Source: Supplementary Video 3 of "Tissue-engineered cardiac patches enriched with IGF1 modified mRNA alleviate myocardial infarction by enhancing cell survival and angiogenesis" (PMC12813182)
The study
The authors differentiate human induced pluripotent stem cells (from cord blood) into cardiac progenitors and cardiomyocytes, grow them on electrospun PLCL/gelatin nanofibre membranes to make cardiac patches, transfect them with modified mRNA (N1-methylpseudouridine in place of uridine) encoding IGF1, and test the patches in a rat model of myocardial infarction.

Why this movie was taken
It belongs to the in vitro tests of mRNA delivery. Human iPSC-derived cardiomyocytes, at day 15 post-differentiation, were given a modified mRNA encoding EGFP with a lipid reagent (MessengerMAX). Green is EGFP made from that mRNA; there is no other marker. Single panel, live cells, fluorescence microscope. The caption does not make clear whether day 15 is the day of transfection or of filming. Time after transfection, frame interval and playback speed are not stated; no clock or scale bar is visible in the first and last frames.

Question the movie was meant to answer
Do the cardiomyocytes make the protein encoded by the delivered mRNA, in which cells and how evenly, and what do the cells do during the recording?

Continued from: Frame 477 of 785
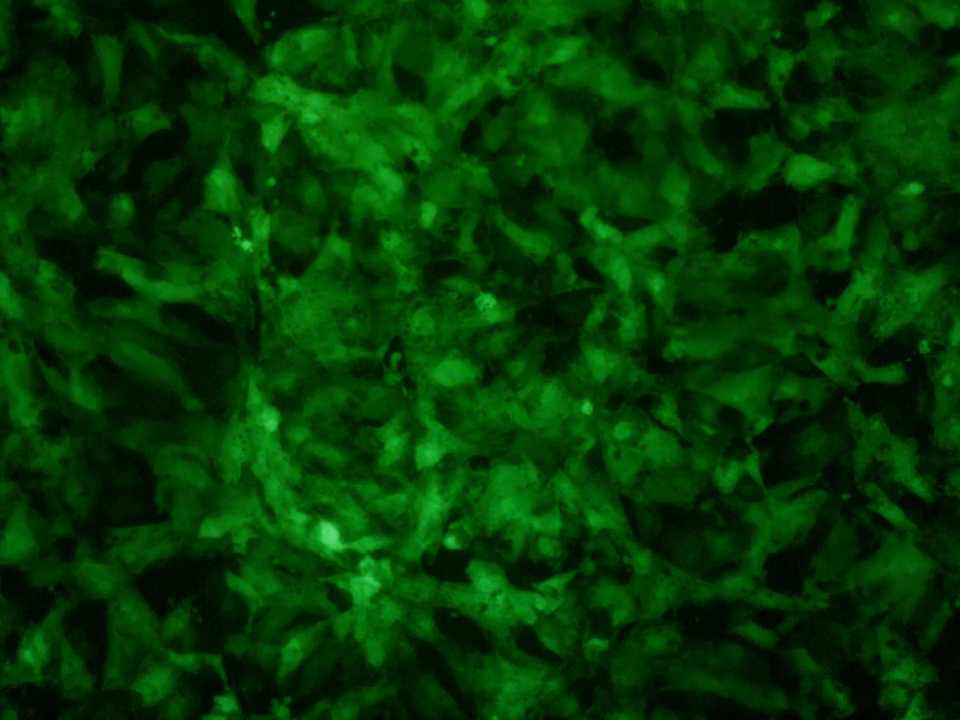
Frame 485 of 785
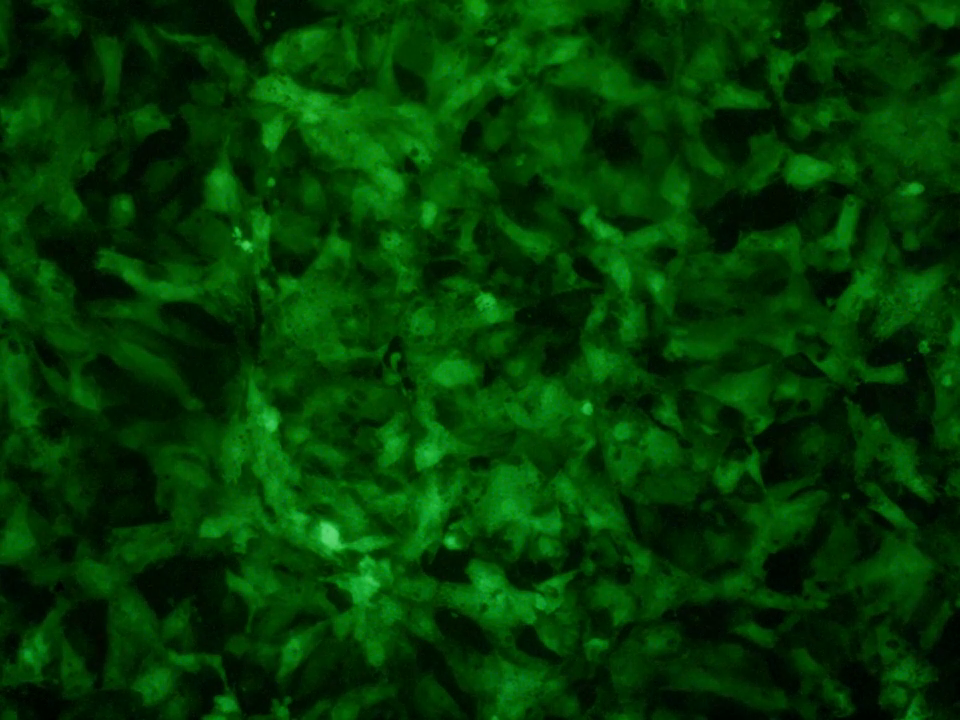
The layer settles from the end of a relaxation into rest. Over these few frames the cells lose the small displacement that remained, and the crescent-shaped gap and the narrow dark cleft between the elongated cells and the broad sheet beside them hold their shapes. Nothing is pulling on the layer now, so the positions seen here are its unloaded ones, set by attachment to the substrate and to neighbours.

EGFP brightens by about 6% over the whole field at frames 479 to 483 and then falls back. A jump shared by every cell and gone within a few frames comes from the imaging, not from protein synthesis, and it accounts for the slight change in fine detail. The uneven pattern between cells stays as it was, as expected for a long-lived protein in intact cells.

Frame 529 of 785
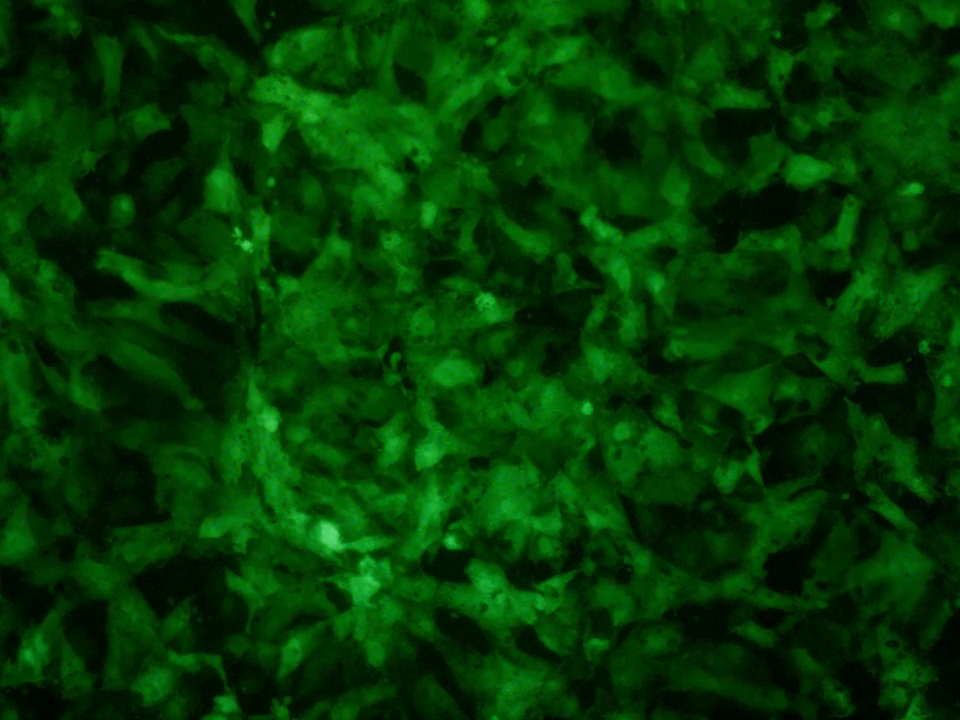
The layer makes one complete beat and returns to rest. Cells start to move near frame 495, reach nearly full displacement by about frame 501, and have recoiled by about frame 525. The edge of the crescent-shaped gap is carried first one way and then another during the beat, because the cells on its two sides are pulled most strongly at different times. In the crowded centre, the speckled cell and the angular bright cell approach each other by about one and a half per cent of their spacing and then separate again.

The wider layer takes part, but in different directions from patch to patch, so the movement is coordinated in time without being a uniform shortening of the sheet. Randomly oriented myocytes pulling on a continuous layer would do this.

EGFP keeps its uneven pattern without leakage or fading, so the expressing cells remain intact.

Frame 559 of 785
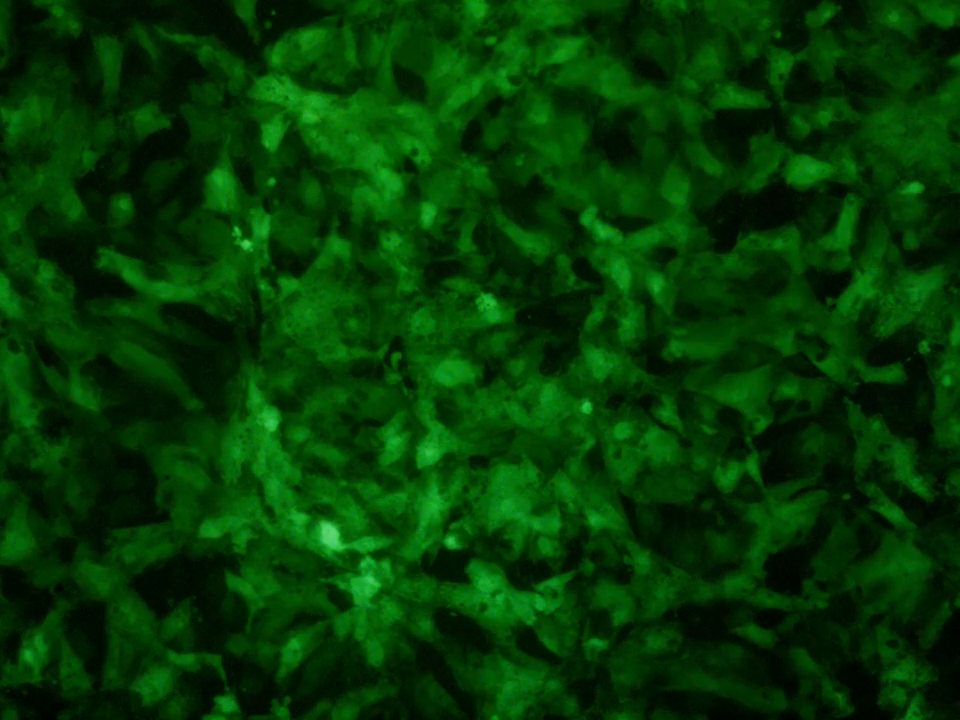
The layer beats again, and the frame catches it in early relaxation. Cells move from about frame 539, reach nearly full displacement by about frame 545, and at frame 559 still keep around three quarters of it. The angular bright cell lags behind most of the layer and is near its farthest point now, drawn toward the crowded centre. That explains why the small dark gap beside it looks slightly more open than at the start, when the layer was at rest.

The cell's lag could mean that it is pulled late by neighbours, or that myocytes next to it contract longer than others; the movie does not separate these. The tissue between it and the star-shaped cell is stretched by about one and a half per cent at the same time, so shortening in one patch is taken up by lengthening in another.

EGFP stays in the same bright and dim cells without leakage, so the expressing cells remain intact.

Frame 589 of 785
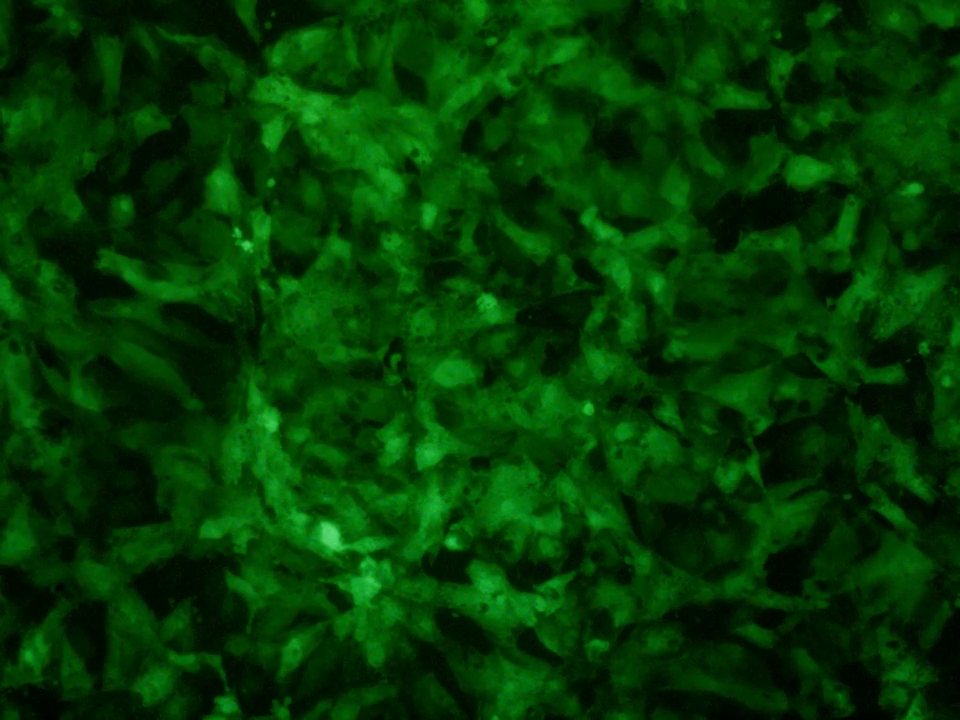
The layer finishes one beat and contracts in the next. Cells are back at rest by about frame 571, stay there for about ten frames, and are then pulled abruptly from about frame 581, so that frame 589 lies near full displacement. The speckled cell has moved toward the large dark gap again, and the small round bright cell has shifted along with the tissue around it. The brightest cell moves too, so the patch is not moving against stationary neighbours; all are pulled, by different amounts and in different directions.

The spacing from the previous beat is about 44 frames, as before, so the pacemaking source remains regular.

The large gap stays open and the same cells keep their EGFP, so the force leaves the layer and its expressing cells intact.

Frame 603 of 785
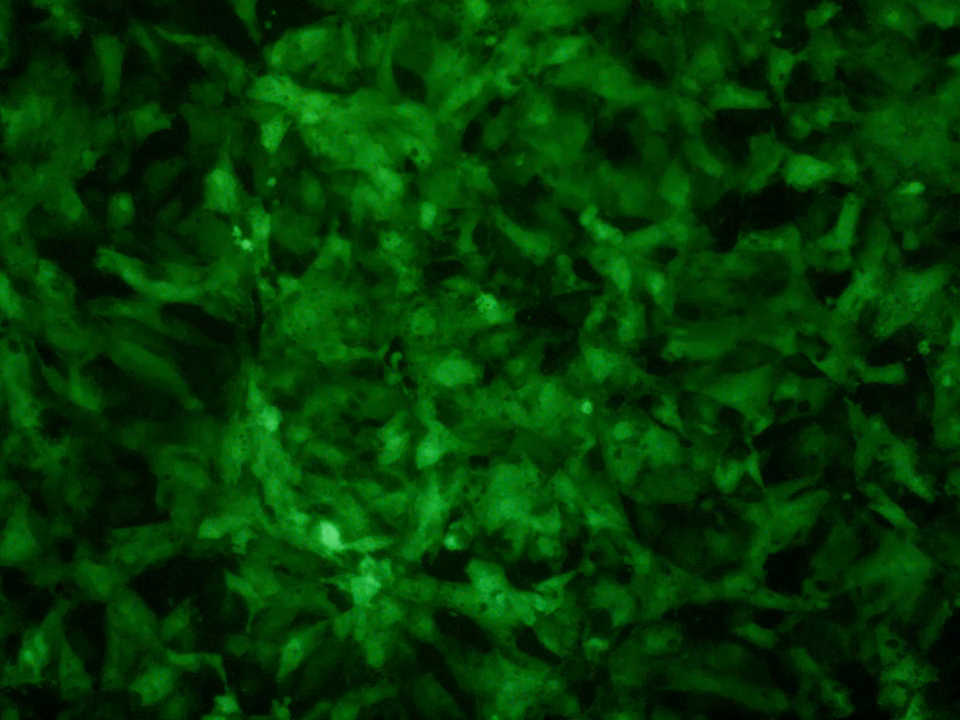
The layer holds its contraction and starts to let go. Most cells remain near full displacement until about frame 599 and have begun to drift back at frame 603. Within this hold the pull is redistributed: the small round bright cell, first drawn away from the angular bright cell, reverses and moves toward it, while the angular cell is drawn toward the crowded centre. Their spacing therefore shrinks by nearly one per cent between the start and the end of the interval.

A reversal while the layer as a whole is still contracted means that different patches reach peak tension at different times. Activation could be spreading through coupled myocytes, or some cells could shorten for longer than others; calcium imaging would be needed to tell.

EGFP stays in the same bright and dim cells, which remain intact.

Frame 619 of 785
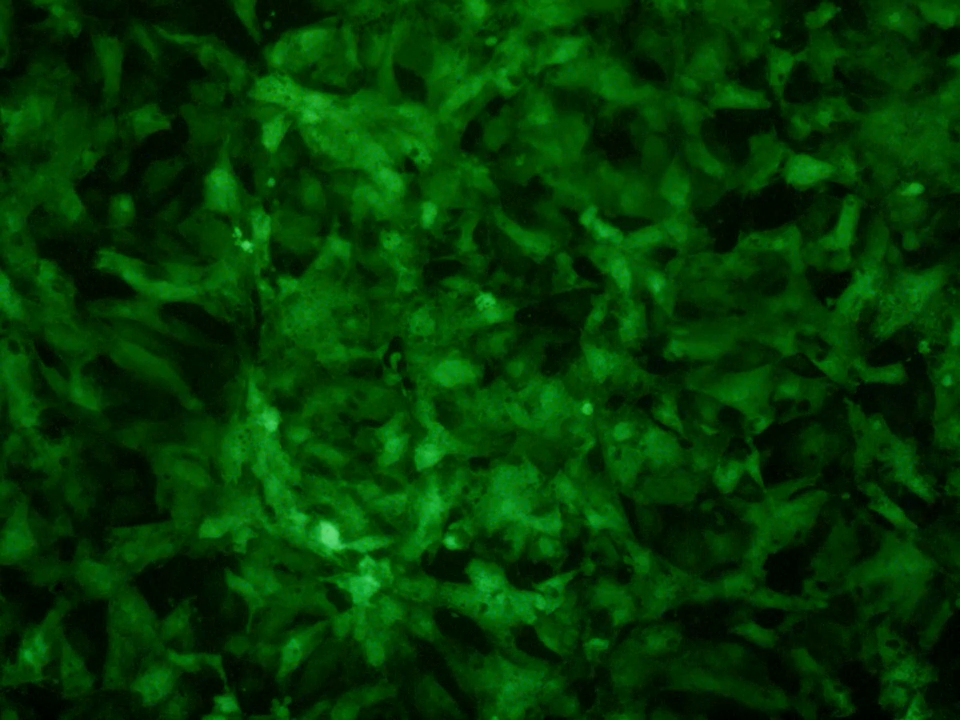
The layer relaxes fully. Cells recoil through these frames and are back near their resting positions at frame 619: the angular bright cell moves out of the crowded centre again, the small round bright cell returns, and the outline of the crescent-shaped gap recovers. The change seen in the gaps is thus the release of a beat that was under way when the interval began.

Recoil restores the layout without any visible residue, which fits sarcomeres lengthening as calcium is removed while stretched neighbours and attachments pull the cells back.

EGFP stays in the same cells without leakage, so they remain intact.

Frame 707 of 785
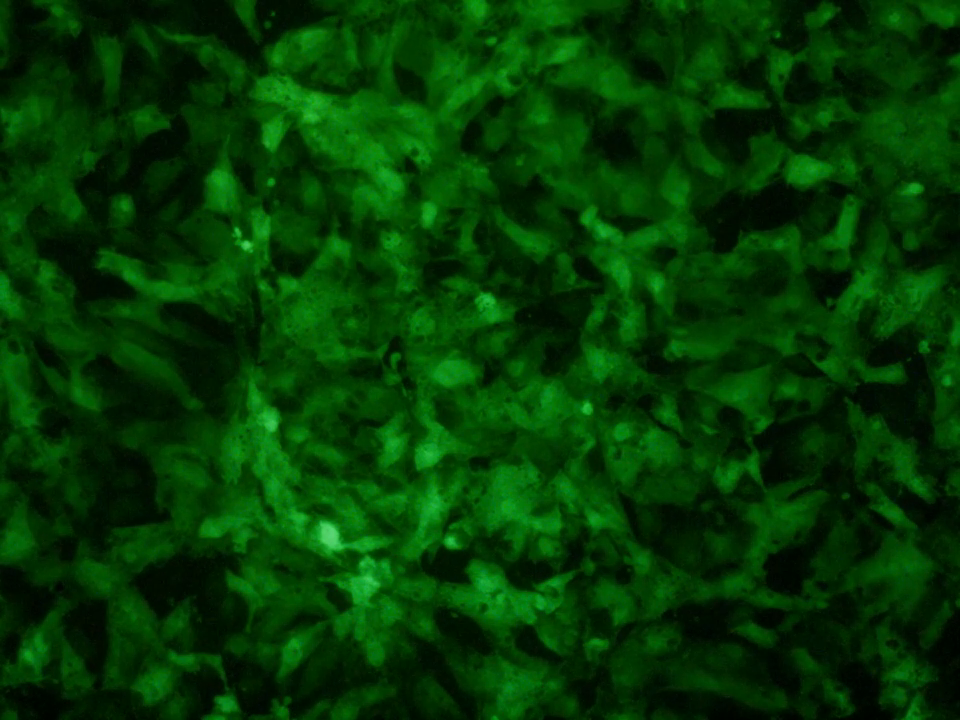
The layer beats twice, near frames 633 and 675, and is at rest at frame 707. Both beats have the usual quick pull and slower recoil, match the earlier ones in size, and return the crescent-shaped gap, the small round bright cell and the angular bright cell to the same resting positions. Comparing only the first and last frames would suggest that nothing happened, because both fall between contractions.

Neither sustained shortening nor retraction has built up, so the myocytes relax completely between beats and the layer's attachments are not being remodelled on this timescale.

EGFP keeps its uneven pattern without obvious fading or leakage, consistent with a stable protein pool in intact cells.

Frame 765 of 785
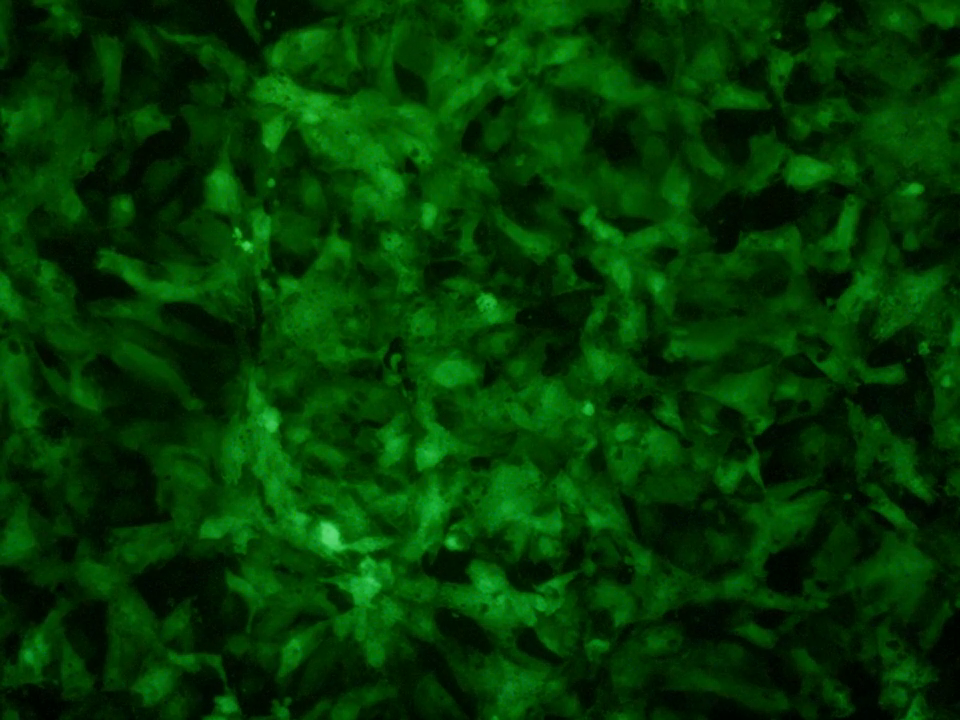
The layer makes one full beat near frame 721, rests, and is again contracting at frame 765. Cells leave rest near frame 761 and have almost reached full displacement at the end, so this frame catches the quick pull itself. The spacing is still about 44 frames. If the movie plays in real time at 30 frames per second, which is not stated, that is about 41 beats per minute, a plausible spontaneous rate for these cells.

The angular bright cell has so far moved little from its resting place, while the speckled cell is already drawn toward the large dark gap, the same order as in earlier beats. A fixed order from beat to beat points to a stable arrangement of pacing, coupling and attachment.

EGFP remains in the same bright and dim cells. Intact, beating tissue thus still holds the protein made from the delivered mRNA, widely but unevenly across the layer.

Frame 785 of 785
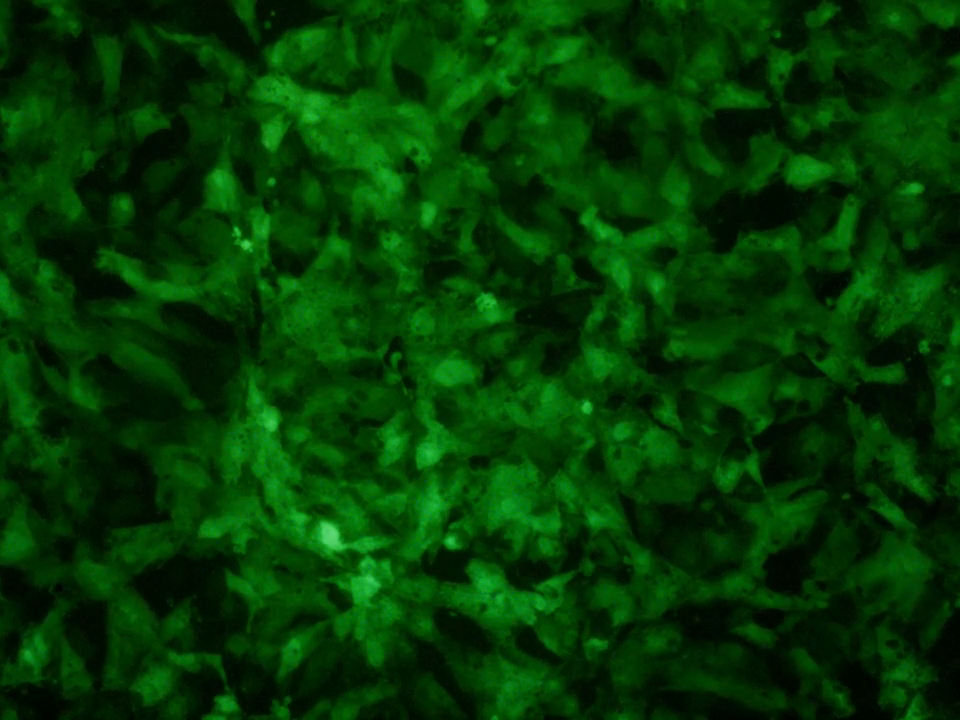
The layer ends the recording part-way through a relaxation. Cells hold the last contraction until about frame 775 and have recovered nearly half of their displacement at frame 785, which is why the crescent-shaped gap and the small round bright cell end slightly away from their resting places.

Across the recording the layer beats 18 times, about 44 frames apart, with no skipped beat and no loss of amplitude. Cells over most of the field move in time, but by less than about a tenth of a cell width and in different directions, so this is a coordinated rhythm in a firmly attached sheet rather than a large visible shortening.

EGFP stays in the same bright and dim cells to the end. The movie supports widespread but uneven translation of the delivered mRNA in a culture that remains attached, intact and rhythmically contracting. Without a cardiac marker, it cannot say which EGFP-positive cells contract and which are pulled.

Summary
These human iPSC-derived cardiomyocytes have translated the delivered mRNA, and the layer that carries the EGFP beats. EGFP already fills most visible cells at frame 1, unevenly, and keeps the same pattern to frame 785 without leakage or detachment. The field dims by only about 3%, most simply slight photobleaching or exposure drift; brief brightenings of the whole field near frames 21, 135 and 480 are imaging steps. The current translation rate cannot be read.

The layer contracts 18 times, from near frame 13 to near frame 765, about 44 frames apart (standard deviation 2 frames, partly from sampling and repeated frames), with no skipped beat and constant size. In each cycle, cells are pulled within about 6 frames, hold, recoil by about 26 frames after the peak, and rest. As known from other work, calcium triggers sarcomere shortening and its removal allows relaxation. Movement involves most of the field but is less than about a tenth of a cell width, so resting and contracted frames look alike. Neighbouring patches move in different directions, some drawing together by one to two per cent and others stretching, which excludes stage drift or simple defocus. Only at 30 frames per second in real time, which is not stated, would the rate be about 41 beats per minute, within the 12 to 66 reported for single cells elsewhere (PMC3984432).

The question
The movie largely answers it. The culture makes the encoded protein: EGFP is present in most visible cells, with severalfold apparent differences between neighbours (frames 1 to 785). Cell thickness, overlap and focus add to that unevenness, and dark areas may be untransfected cells or gaps, so efficiency cannot be counted.

During recording, the layer stays intact and beats rhythmically across most of the field, EGFP-positive cells included. Delivery and translation are therefore compatible with regular contraction, although with no untransfected control here the movie cannot exclude a change in rate or force. Which moving cells contract and which are pulled is unresolved, and EGFP does not identify myocytes.

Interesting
1. The rhythm and amplitude are steady over 18 beats. This could reflect a stable pacemaking source that tolerates transfection and illumination. I am confident of the regularity, not of its cause. The study's other beating movie repeats about every 23 frames, but neither frame rate is stated, so slowing cannot be inferred. Calcium or voltage imaging at a known frame rate, beside untransfected and reagent-only controls, would test it.

2. Beats do not reach every patch at once. Much of the tissue around and beyond the small round bright cell moves about two frames before cells on the opposite side, in all 17 beats that could be timed, while the angular bright cell peaks about ten frames later. Conduction through coupled myocytes, unequal contraction times or passive pulling could explain this; in other sheets contraction starts at several sites despite one spreading excitation (PMC7511828). I am fairly confident of the order, not of the explanation. Calcium mapping, then staining for troponin T and connexin 43, would separate these.

3. Some EGFP-filled cells contain small dark spots that persist. They could be vacuoles, lipid droplets or swollen endosomes from lipid delivery. I am moderately sure they exclude EGFP and unsure what they are. Lysosome and neutral-lipid dyes, compared with reagent-only and untreated cells, would tell; labelled mRNA would test a link to uptake.

